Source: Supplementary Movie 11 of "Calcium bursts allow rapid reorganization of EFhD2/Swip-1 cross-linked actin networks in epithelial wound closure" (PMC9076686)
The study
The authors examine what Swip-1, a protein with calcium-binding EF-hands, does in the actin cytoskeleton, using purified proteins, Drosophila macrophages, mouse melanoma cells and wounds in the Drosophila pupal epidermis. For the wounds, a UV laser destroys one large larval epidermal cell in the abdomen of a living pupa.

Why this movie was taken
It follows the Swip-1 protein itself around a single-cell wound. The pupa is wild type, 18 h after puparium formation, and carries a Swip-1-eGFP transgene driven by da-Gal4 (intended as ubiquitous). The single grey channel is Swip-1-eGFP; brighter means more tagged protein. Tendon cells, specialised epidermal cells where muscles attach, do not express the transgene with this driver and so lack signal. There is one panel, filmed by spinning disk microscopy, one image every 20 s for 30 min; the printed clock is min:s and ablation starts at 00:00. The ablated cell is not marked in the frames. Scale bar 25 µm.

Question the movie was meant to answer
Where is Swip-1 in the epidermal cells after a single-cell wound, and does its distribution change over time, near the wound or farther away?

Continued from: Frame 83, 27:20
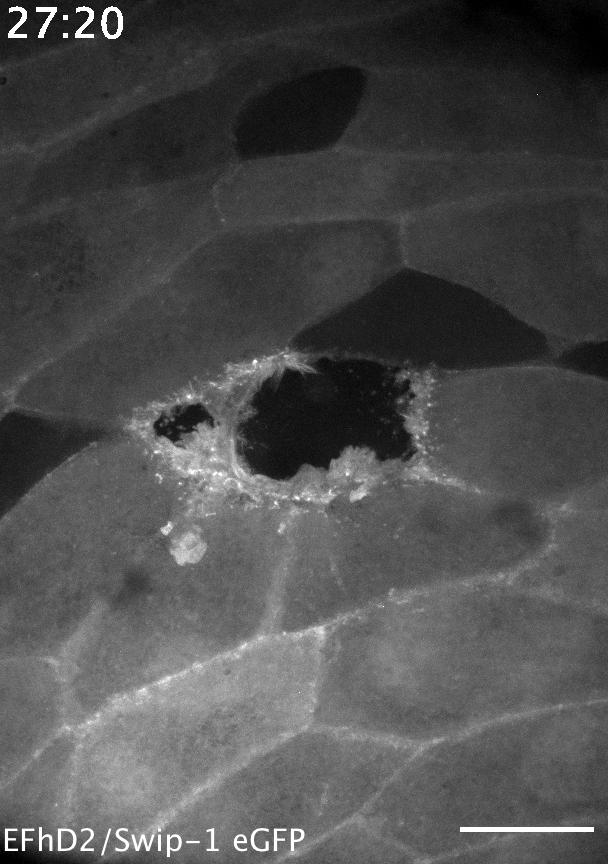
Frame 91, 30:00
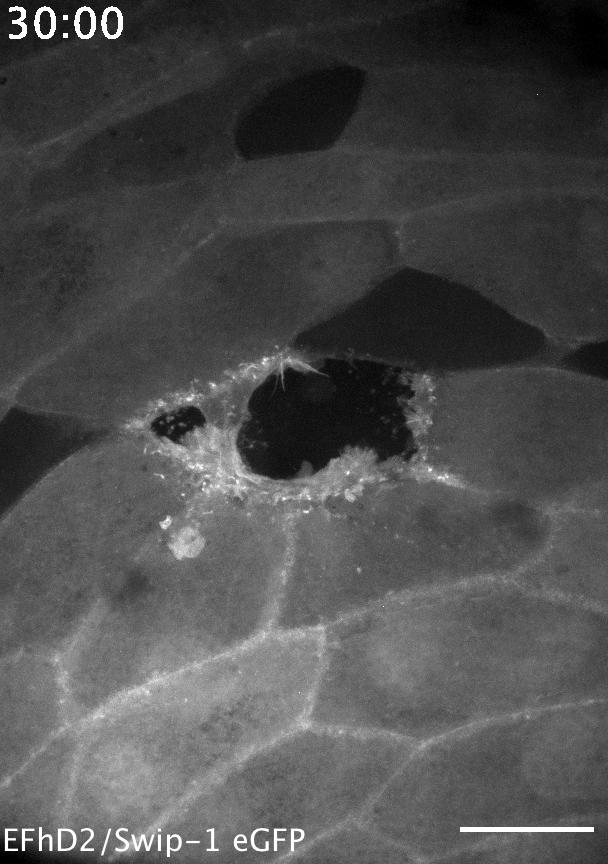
The bridge between the two facing neighbours holds, and its smooth edge extends along the left-hand cell's margin toward the shared contact. Scallops there flatten into a concave arc lined by Swip-1 strands, probably actin bundles under tension. Near the opposite neighbour the strands become less distinct and the edge divides into two shallow bays by 29:40, so any cable is probably uneven. The isolated pocket becomes smoother but stays about 10 µm long, and the larger gap hardly changes.

Protrusion continues locally: the opposite neighbour extends thin, filopodium-like spikes, and a small bleb- or lamella-like knob rises near the shared contact from 29:20. The disc stays in place, its identity unresolved.

Farther away, contacts look sharper and largely quiet. Over 30 min Swip-1 therefore shows two behaviours: a transient response spreading through several cells, and lasting enrichment in wound-edge structures. Its calcium dependence remains untested here, and the wound is still open, with about 500 µm² uncovered.

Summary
The larval epidermis is a one-cell-thick barrier, so when one cell dies its neighbours must rebuild their actin to cover the gap. At 00:00 Swip-1 is mostly cytoplasmic, with modest enrichment at contacts. By 00:20 the wounded cell loses most of its soluble Swip-1, very probably through ruptured membrane. After more than a minute's lag, neighbours concentrate Swip-1 at wound-facing edges (02:00–02:40) and build ruffling, lamellipodia-like sheets. These protrusions do most of the covering: the open gap falls from about 1,000 µm² at 03:40 to 700 µm² at 09:00. Meanwhile a granular Swip-1 response appears cell by cell through about three rows; it rises, fades, and in second-row cells is followed by small wound-directed fringes (09:00) that flatten by about 15:20.

At the margin, Swip-1 condenses into smooth strands that span several neighbours and move inward (11:20–15:20), probably a contractile actomyosin cable, which slows and loses continuity by 23:20. Facing protrusions then meet (about 24:00) and bridge the narrow end, leaving a small pocket. At 30:00 about 500 µm² is still open. Neither actin, myosin nor calcium was labelled, so these mechanisms are inferred; Lifeact recordings of the same wound model do show lamellipodia giving way to contractile actin bundles (PMC11519390).

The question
The movie answers where Swip-1 is and that it changes, quite clearly for this one wound. Near the wound, Swip-1 shifts from diffuse cytoplasm and contacts (00:00) to the wound edges, where it stays enriched in protrusions, strands and the bridge (03:40, 09:00, 19:20, 30:00). Farther away, it appears as a transient granular band and then at wound-facing contacts (03:40–09:00), before returning close to baseline (19:20, 30:00). The distant response is uneven and cannot be followed through tendon cells. The movie only partly explains the change: it cannot show whether calcium drives recruitment, whether Swip-1 tracks actin exactly, or whether closure needs Swip-1. Other work reports that calcium makes Swip-1's actin cross-links transient and that Swip-1 drives the initial phase of closure (PMC10070769).

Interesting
1. Swip-1 forms a band that starts at each cell's wound-facing border and moves away at only a few µm per minute. The first second-row cell starts before the first-row band reaches it, so the band is probably not handed on across the border. In a companion recording the calcium wave travels at about 2 µm per second, fast enough to trigger all these cells within seconds, each then responding after its own lag. A companion Lifeact recording of one swip-1 mutant wound shows a similar cell-by-cell band, so it is probably actin remodelling that does not need Swip-1. I am confident about the spread, unsure of the trigger. Imaging Swip-1, F-actin and calcium in one wound, then blocking gap junctions or diffusible-signal receptors, would test this.

2. Second-row cells form wound-directed fringes without a free edge (09:00), possibly cryptic lamellipodia that help shift the sheet inward. I am moderately confident, but first-row rear edges could be ruffling instead. Labelling single cells mosaically would assign the fringes, and inhibiting Rac or Arp2/3 in those cells would test their role.

3. Protrusions split the gap, and the bridge then acquires a smooth, concave, strand-lined edge. Tension may be rerouted through the new contact. The bridging is clear, the tension a guess. Imaging E-cadherin and myosin, plus laser cuts to measure recoil, would test it.

